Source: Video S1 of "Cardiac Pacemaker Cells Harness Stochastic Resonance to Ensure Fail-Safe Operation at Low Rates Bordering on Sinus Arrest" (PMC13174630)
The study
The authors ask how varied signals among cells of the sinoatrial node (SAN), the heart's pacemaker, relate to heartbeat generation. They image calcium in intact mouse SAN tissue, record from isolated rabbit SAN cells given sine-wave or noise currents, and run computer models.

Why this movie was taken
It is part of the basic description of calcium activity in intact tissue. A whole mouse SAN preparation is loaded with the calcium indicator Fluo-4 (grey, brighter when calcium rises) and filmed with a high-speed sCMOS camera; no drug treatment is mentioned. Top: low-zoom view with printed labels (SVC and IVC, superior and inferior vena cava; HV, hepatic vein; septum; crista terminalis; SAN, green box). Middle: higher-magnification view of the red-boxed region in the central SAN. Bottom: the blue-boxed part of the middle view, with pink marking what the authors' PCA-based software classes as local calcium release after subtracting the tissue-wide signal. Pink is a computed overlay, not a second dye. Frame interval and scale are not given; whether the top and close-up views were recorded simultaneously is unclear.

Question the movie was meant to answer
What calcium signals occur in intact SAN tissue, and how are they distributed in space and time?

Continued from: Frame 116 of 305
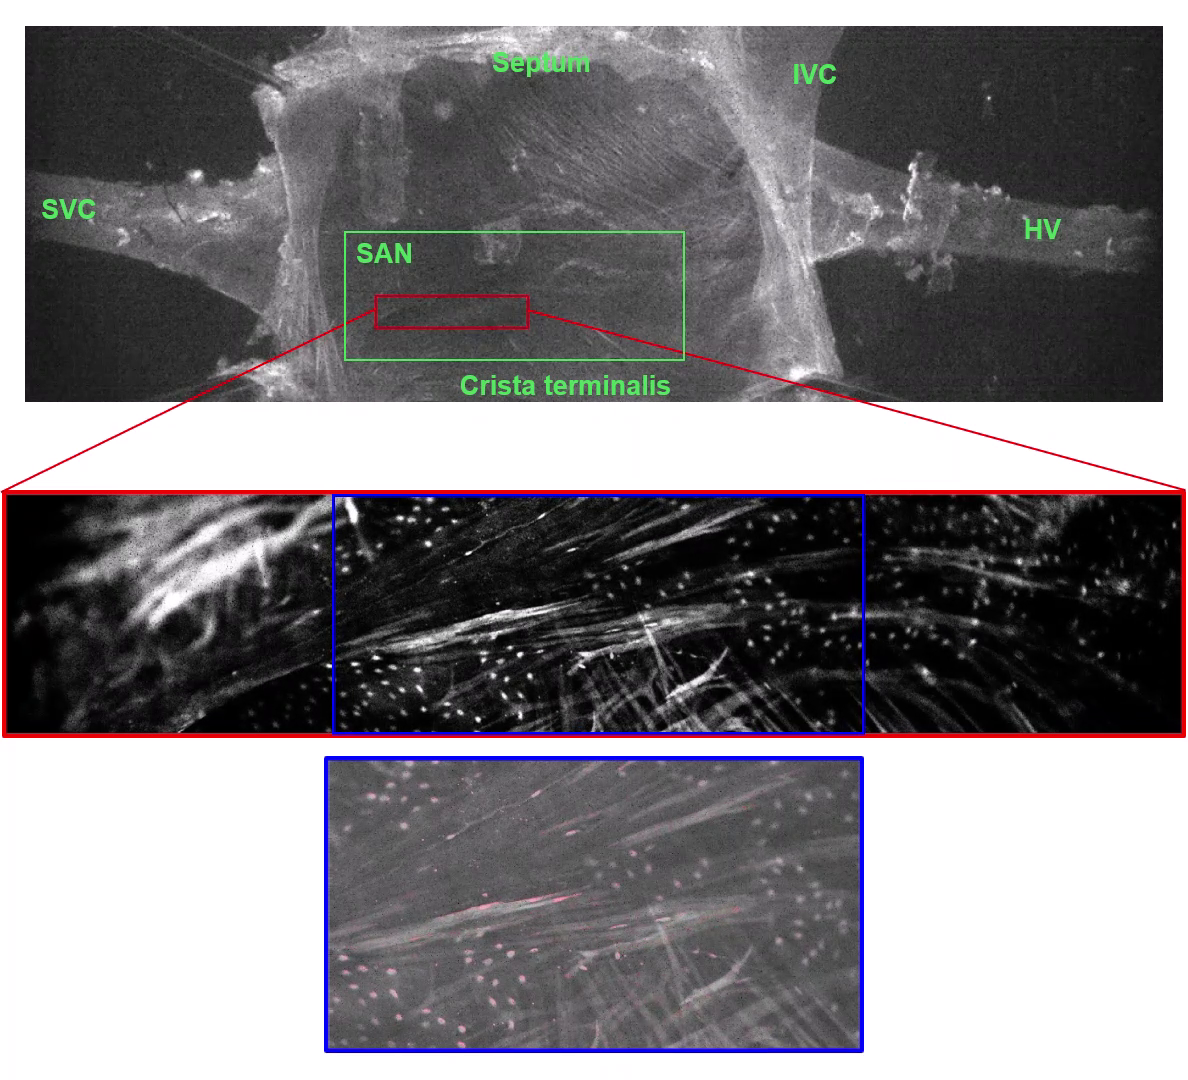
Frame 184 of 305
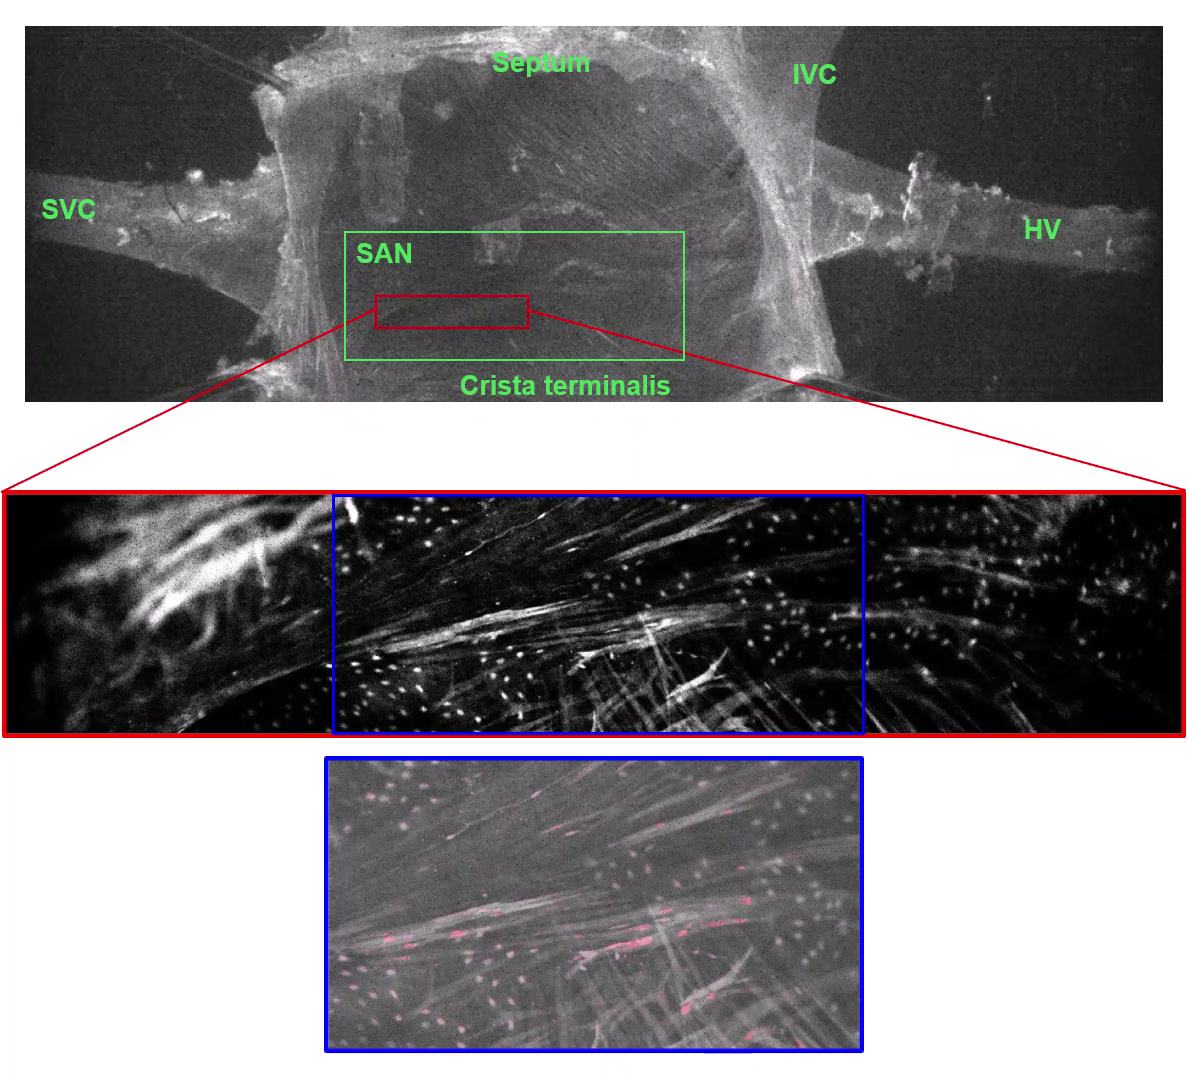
A single segment can hold calcium for a whole cycle while the rest of the node relaxes. In the unmarked close-up, part of the strand beside the meshwork brightens with the beat near frame 157, climbs for about ten more frames as its neighbours dim, and is still high when the beat near frame 181 arrives. It lasts about 27 frames at half height, against about 6 for the tissue. A main-bundle segment does much the same after the beat near frame 112. Sustained or spreading ryanodine receptor release is the likely cause.

This is the segment marked at frame 71. Beat by beat, the uneven cells in the unmarked view match those marked about 100 frames earlier, so both views show one recording, with the marked view running ahead. The marks trail the Fluo-4 rises by only a frame or two. They therefore report real local rises, and these begin with the shared transient.

The marked view at frame 184 is about two frames past a shared peak. New signals fill the strand beside the meshwork, the superior caval part of the main bundle and the foot of the branched cell, after marks had nearly vanished by frame 179.

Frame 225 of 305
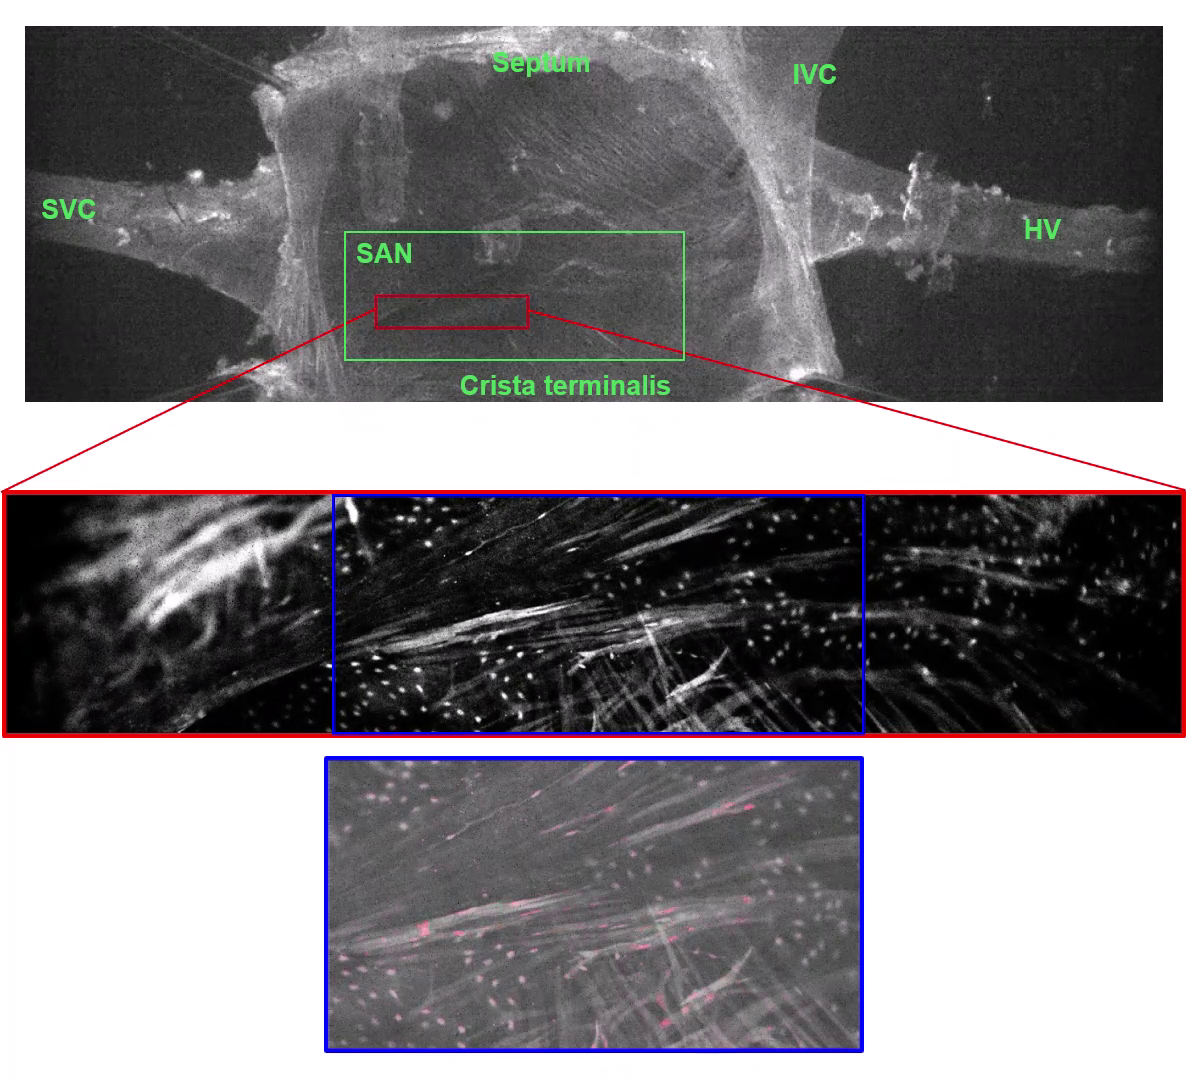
Neighbouring cells now prove to alternate strong and weak calcium transients. In the unmarked close-up, one segment of a fine septal-side strand has large transients on the beats near frames 46, 90, 136, 181 and 225 and less than half that rise on the beats between. The adjoining segment toward the superior caval vein, in the same strand, is large on the opposite beats. This opposite phase rules out a tissue-wide or imaging cause. As in calcium alternans of other heart muscle, stores or ryanodine receptors may not recover fully every cycle; a cell fully excited only every second beat would look similar. Coupling keeps these cells on the common beat without equalizing their release.

The marked close-up passes through its most widespread local activity. After the shared peak at frame 202, marks cover segments of the main bundle, the strand beside the meshwork and the branched cell, contract to a few patches, and are nearly gone at frame 221 as the next upstroke begins. At frame 225, two frames past the next peak, a new set appears: a spot toward the superior caval end of the bundle, parts of the meshwork and branched cell, and a septal-side strand.

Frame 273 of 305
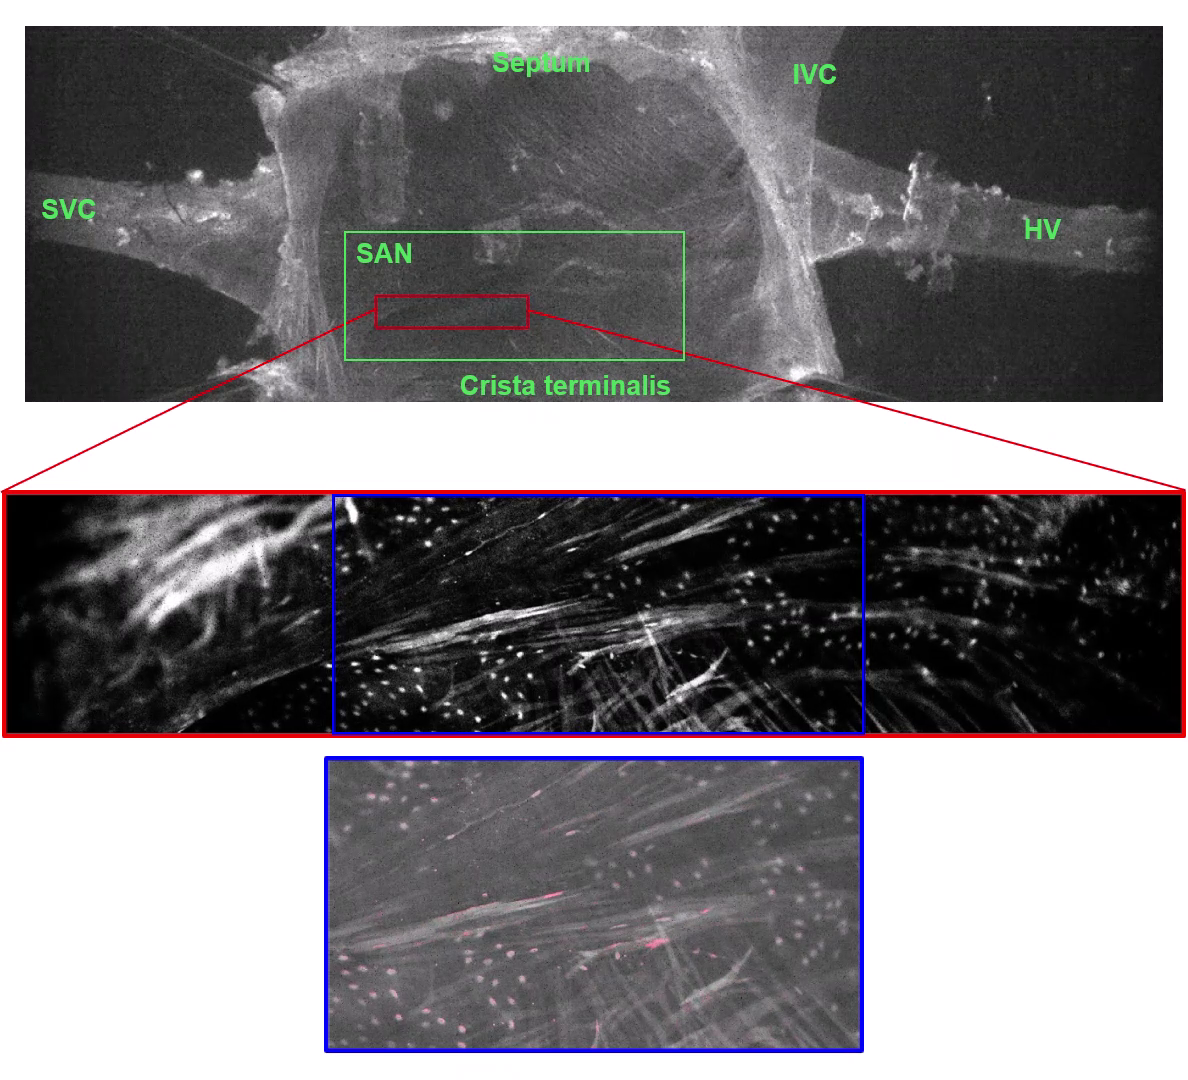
Some segments recruit an unusually long release only every few beats. In the unmarked close-up, the foot of the strand beside the meshwork outlasts its neighbours after the beat near frame 269, as it did after the beats near 24, 90 and 181, so every third or fourth beat. A main-bundle segment does so after the beat near 247, as it did near 90. In each case calcium rises with the shared upstroke and then lingers. Slow refilling of the sarcoplasmic reticulum or slow recovery of ryanodine receptors could set this interval.

In the marked close-up, two shared transients peak near frames 244 and 264, and local signals again follow the peaks. After the second, a brief patch at the meshwork's far edge comes first, then a strong one in the strand beside the meshwork, which has shrunk to a compact remnant beside a thin streak in the main bundle.

The septal muscle fires near frame 257, about half a cycle before the unmarked nodal strands rise. That is too long for ordinary node-to-atrium conduction, and in the low-zoom view the node and septum rise together, so the views are simply not aligned in time.

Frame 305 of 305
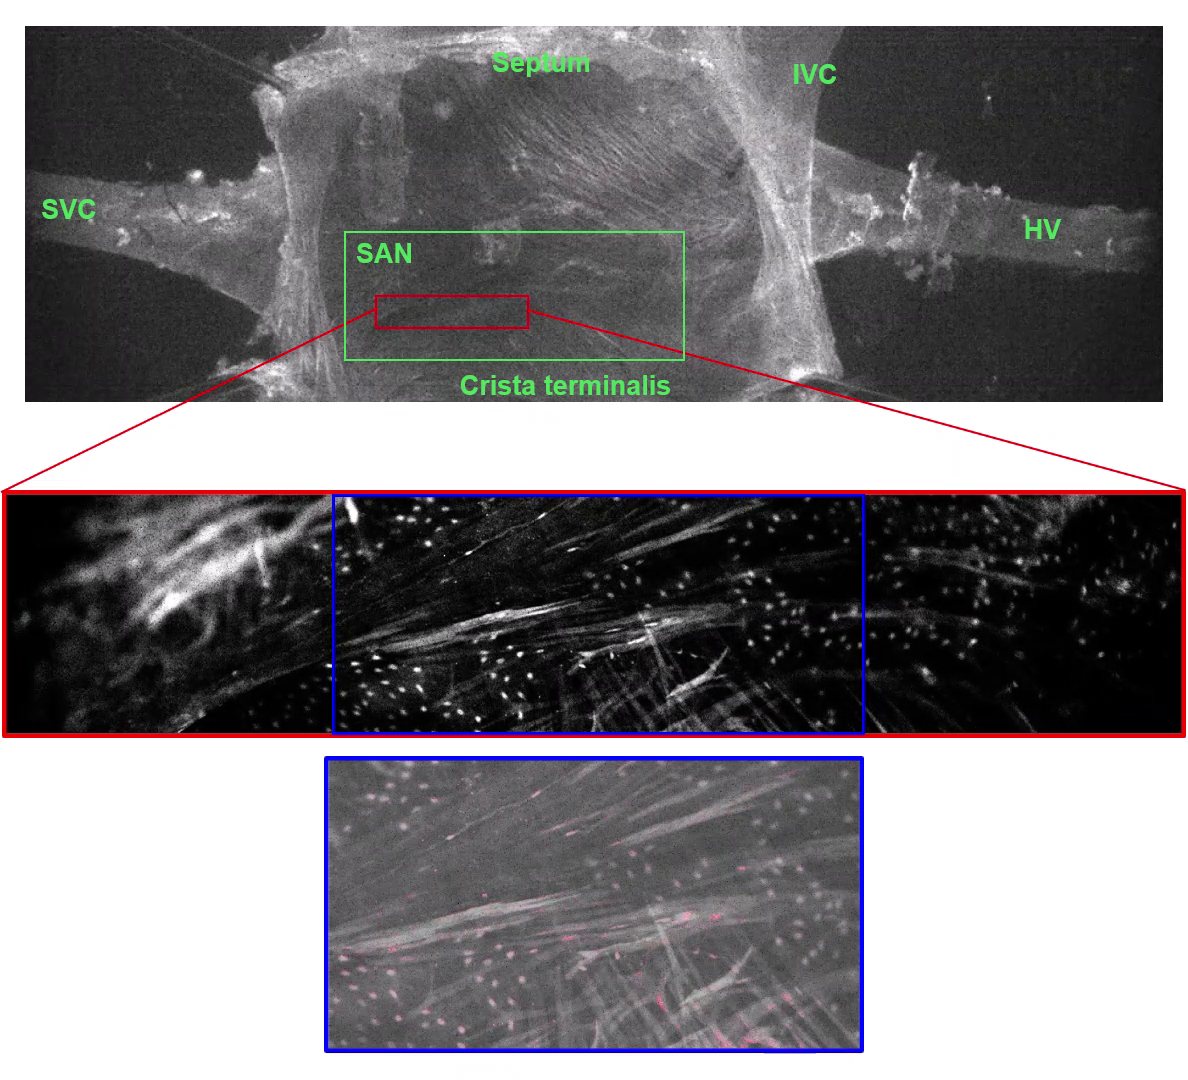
The marked close-up ends on a new shared beat: Fluo-4 rises in strands and meshwork together over the last few frames, and the first marks appear as it peaks, at the meshwork's far edge and near the branched cell. The meshwork is often first, but within the transient rather than ahead of it, so these cells may simply rise faster or more strongly than the strands. The patch left in the strand beside the meshwork shrinks as this beat begins.

The preceding cycle ran similarly. After the peak at frame 284, marks spread through the branched cell, the neighbouring strand and the main bundle, lingered along the bundle's edge, and contracted to that one strand segment, which held calcium through diastole. In the unmarked close-up, which ends in diastole, a different main-bundle segment stays bright after the beat near frame 290. It did the same after the beats near 24, 112 and 204, every fourth beat.

Long-lasting segments could feed depolarizing sodium-calcium exchange current to their neighbours late in diastole, but voltage is not measured. Overall, the node combines one shared rhythm with uneven, recurring local signals, and no site is shown to trigger a beat.

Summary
The node's myocytes share a calcium transient every beat, but differ in how large it is and how long it lasts. In the shared transient, action potentials probably open L-type channels and trigger sarcoplasmic reticulum release, after which SERCA and sodium-calcium exchange clear the calcium. Local signals mostly begin at this transient and outlast it in separate segments. Meshwork cells are often marked first and fade quickly. A few strand segments stay bright for a whole cycle, such as the strand beside the meshwork marked at frame 71. The set of cells changes from beat to beat.

The three views are not synchronized. Beats come about every 21.3 frames in the low-zoom view, 22.2 in the unmarked close-up and 20.7 in the marked one. The two close-ups show the same recording, with the marked one about 100 frames ahead. Marks must be timed against the Fluo-4 in their own view; by that measure they follow the shared peak rather than precede the beat. No real time scale is given.

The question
The movie answers it partly. It shows a shared nodal transient and local signals confined to strand segments or meshwork cells. The local signals are genuine Fluo-4 rises, since the unmarked close-up repeats them. They are patchy and recur at familiar sites with variable participation (frames 71, 184, 205 and 287). In the marked view they are fewest on the upstroke and most widespread two to three frames after the peak. Video S2 of the same paper shows a similar order, with the most marks during the decay. This fits reports that local releases in isolated rabbit cells begin on the descending transient (PMC3695077), but a larger or slower transient in one cell would look alike.

Clear local rises starting in late diastole are rare here; small ones may be below detection. Segments still bright in diastole could speed depolarization through exchange current, but voltage was not measured and no site is shown to trigger a beat. In the low-zoom view node and septum rise within about a frame of each other, too close to order.

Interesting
1. Adjoining segments of a fine septal-side strand alternate strong and weak transients in opposite phase, in one segment for all 13 beats from frame 24. I am confident of the alternation, less of its cause: incomplete store or ryanodine receptor recovery, or a cell fully excited every second beat. Recording voltage and calcium together, with pacing at several rates, would separate these.

2. Some segments hold calcium two to four times longer than the tissue, and only every few beats: one in the main bundle after the beats near frames 24, 112, 204 and 290, and the foot of the strand beside the meshwork near 24, 90, 181 and 269. They may be slow calcium waves with their own recovery time. Longer recordings, caffeine to measure store content, and ryanodine receptor block would test this.

3. Compact spots change by only about 7% through a beat, while meshwork signal nearly doubles, yet the software marks many spots in diastole and drops them during each transient. They are probably nuclei or non-myocytes rather than releasing cells, so counts of local release could be inflated in diastole. I am fairly confident of their steadiness, less of their identity. Nuclear, fibroblast and neuronal labels would test this.

